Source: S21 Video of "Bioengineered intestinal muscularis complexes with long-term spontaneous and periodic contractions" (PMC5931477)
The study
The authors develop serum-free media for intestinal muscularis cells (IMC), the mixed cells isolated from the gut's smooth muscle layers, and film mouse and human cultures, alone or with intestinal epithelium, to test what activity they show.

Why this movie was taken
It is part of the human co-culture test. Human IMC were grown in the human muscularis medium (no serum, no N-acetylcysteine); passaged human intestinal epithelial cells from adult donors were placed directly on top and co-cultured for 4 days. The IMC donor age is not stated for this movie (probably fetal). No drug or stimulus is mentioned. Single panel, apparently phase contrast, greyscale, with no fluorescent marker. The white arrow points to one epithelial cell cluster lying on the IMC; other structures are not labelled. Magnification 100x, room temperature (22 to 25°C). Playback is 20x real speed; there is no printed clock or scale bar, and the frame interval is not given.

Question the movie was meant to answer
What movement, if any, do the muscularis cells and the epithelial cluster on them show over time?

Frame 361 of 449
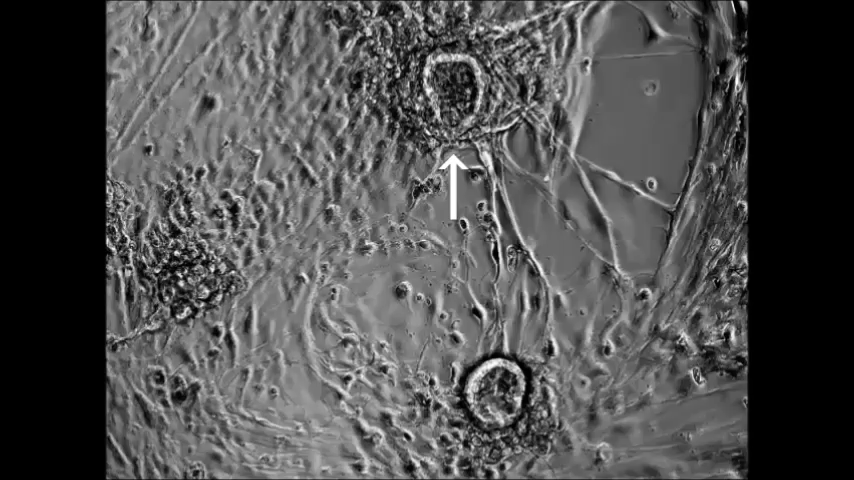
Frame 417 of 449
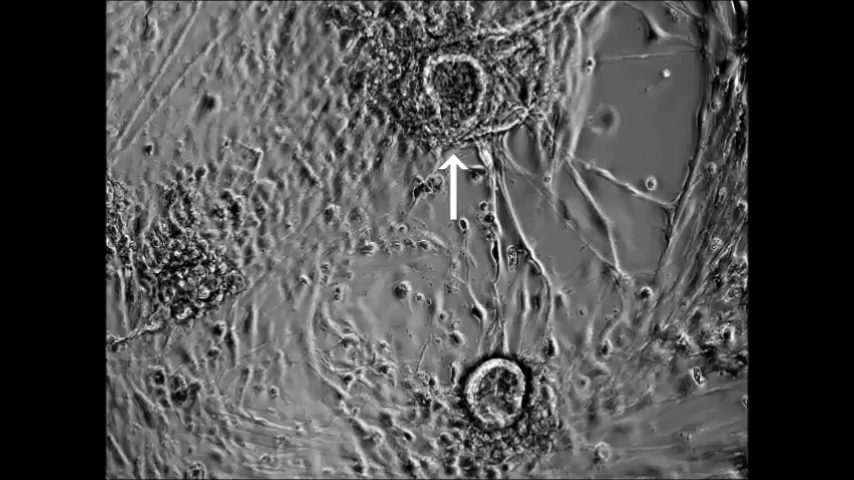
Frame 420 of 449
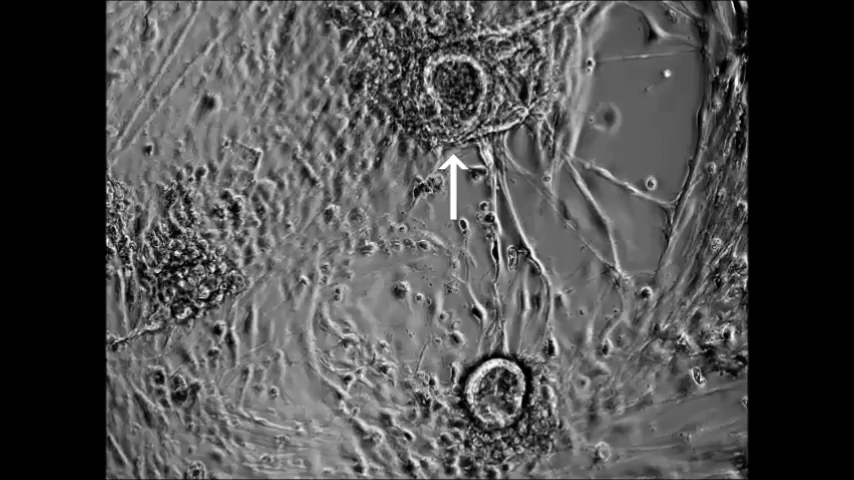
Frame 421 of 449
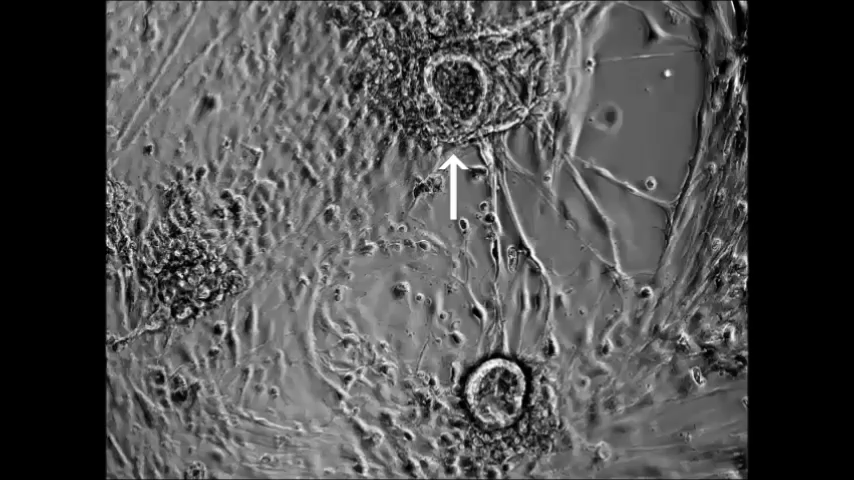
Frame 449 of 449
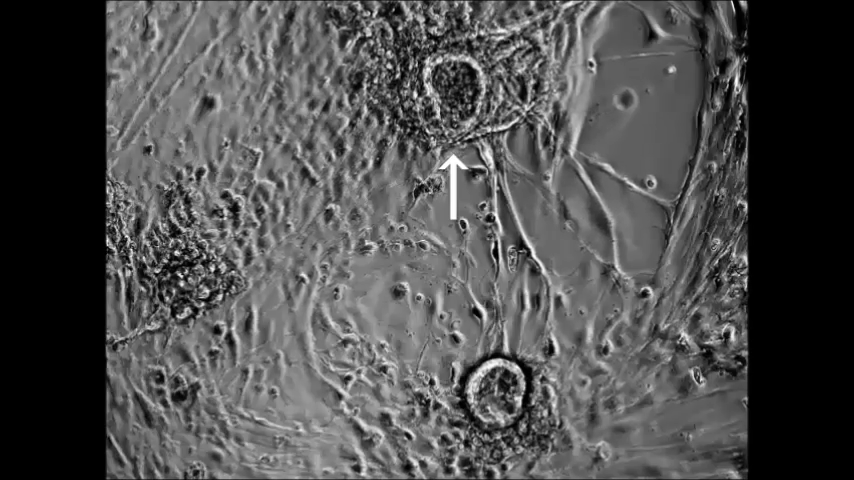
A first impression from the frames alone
The epithelium is rounded, turned and displaced late in the movie, and does not recover fully when the strands do. Seen: for about 410 frames the cluster keeps a tapered outline and shifts only slightly. From about 413 to 421 it slides toward the flank, turns, and its rim becomes rounder and more closed. By 449 the strand junction is close to its resting place, but the cluster is only about halfway back and the lower-edge band still looks changed. Inference: the mound tissue around the cluster probably shortened and left a slow or lasting reshaping. This would be a viscoelastic or plastic response rather than simple elastic transfer. Other explanations are a partial detachment and roll of the cluster, contraction of the epithelium's own actomyosin, or a focus change. It is the only large epithelial response here and does not accompany the strongest strand pull, so the location of the contraction may matter more than its size.

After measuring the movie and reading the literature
Contracting gut muscle carries and turns epithelial cluster
In one late event in one film, an epithelial cluster on human gut-muscle cells moved with the tissue around it, turned about two degrees and became rounder; its outline returned within about 20 s, but its turn had mostly not reversed and it was still moving back when the film ended.

Two things cannot be shown here. No marker or inhibitor identifies muscle as the cause, and the film ends about 17 s (inferred) after the plateau, so a lasting change cannot be tested. What follows is one event in one of two rounded clusters in one film.

The arrowed cluster does respond late. Between frames ~413 and 423 it moves about 2.2 px, turns about 2 degrees (1.2 at the rim) and stretches sideways about 3 %, while control patches, including the second cluster, move at most 0.5 px. Circularity rises from 0.837 (SD 0.008) to 0.891. Motion begins before the codec refresh at 421 and distant tissue does not change in step, so neither codec nor global focus explains it.

Recovery is mixed. By frames 445-449 the outline is back at baseline and the sideways strain about three quarters back. Displacement is only about 40 % back and still falling, and the interior turn has reversed by only about 12 %. The first reader was therefore right about displacement and turn, wrong about roundness. The final angle still lies within the range of frames 2-400.

The likeliest account is a contraction of the mound that carries the cluster. The upper-right mound and junction move at frame 407, the cluster at 415, and cluster translation follows the surrounding ring in 5 of 5 time blocks (r 0.86-0.99). The upper-right mound is also unrecovered, and the strand junction, which the first reader took as recovered, is 1.35 px from rest and moving away again. Postnatal human muscularis cells in this paper can relax over tens of seconds.

Several measurements go against simple passive carriage. The ring as a whole starts with the cluster, not before it. The cluster turns more than the ring (2.1 against 1.3 degrees), untwists less, stretches about twice as much and does not copy the ring's lengthwise compression. The lower-left ring had returned fully. Slip, roll or a slow epithelial response may contribute.

Earlier swings of 0.5-1.5 px occur, and the one at 361-402 returned to within 0.54 px, so this was the largest shape change, not the only response. The strand apex moved about 21 px near frame 300 but about 6 px here, fitting the paper's remark that strain depends on location.

In the mouse film S18 one cluster is carried and turned in 15 contractions; it moves back between them, but its resting position varies by several pixels. The paper plots 4 % stretch for that film and does not measure the human one. New here is only the measurement of a human case of a known kind.

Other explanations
1) Slow (viscoelastic) or lasting (plastic) epithelial response: ~13 %, mostly slow. For: interior turn only 12 % back; 1.5 px left; lower-left ring already back; flow-registered match in the cluster 0.89 at 449 against 0.95-0.97 in frames 350-373. Against: outline back to baseline, strain about three quarters back, upper-right mound equally unrecovered, cluster still moving, final angle inside the earlier range, and the collar lost match too (0.83 from 0.92-0.95).
2) Partial detachment, slip or roll: ~6 % as main cause, more likely as a small part. For: cluster turns more than the ring. Against: outline returns, translation follows the ring.
3) Epithelium's own contraction: ~4 %. For: cluster and whole ring start together. Against: upper-right mound and junction move 8 frames earlier, and the cluster widens without clear loss of area.
4) Focus or codec artefact: ~2 %. Local lifting is not excluded: interior grey rises ~59 to ~62, the opposite of the darkening the paper describes for contracting IMC clusters.
A test separating 1 from the best account (recording to full muscle relaxation) cannot be run on this film.

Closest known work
Nearest: PMC5931477 (source, opened). Same: epithelium displaced and stretched by contracting IMC (4 % in mouse), location dependence stated. Left as new: measurement of one human event (2 deg turn, rounding, ~3 % stretch, unequal recovery of outline and turn).
PMC7891127 (opened as passages): enteroids with contracting longitudinal muscle-myenteric plexus; no epithelial deformation in the passages read.
PMC12373395 (opened as passages): contractile chick gut-muscle organoid, epithelium removed.
PMC9626719 and PMC6131399: search openings only, not opened; imposed organoid stretch, and engineered smooth muscle.

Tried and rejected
Template tracking of the lower rim and junction loses its match in the event; dense flow used. A first S18 run gave ~20 % strain, a tracking failure under ~20 px translation; with pre-translation peaks are ~4-6.6 %, though template match falls to ~0.5 in the two largest excursions. Global focus change rejected. Permanent rounding rejected. S19 PCA switches between states and keeps every fifth frame; not used. My earlier statements that the cluster simply follows the ring and that all neighbouring tissue was equally unrecovered did not survive a check and are narrowed. Searches 19, 20, 29-31, 33 found no report of incomplete epithelial recovery after muscle contraction; this is a limited search.

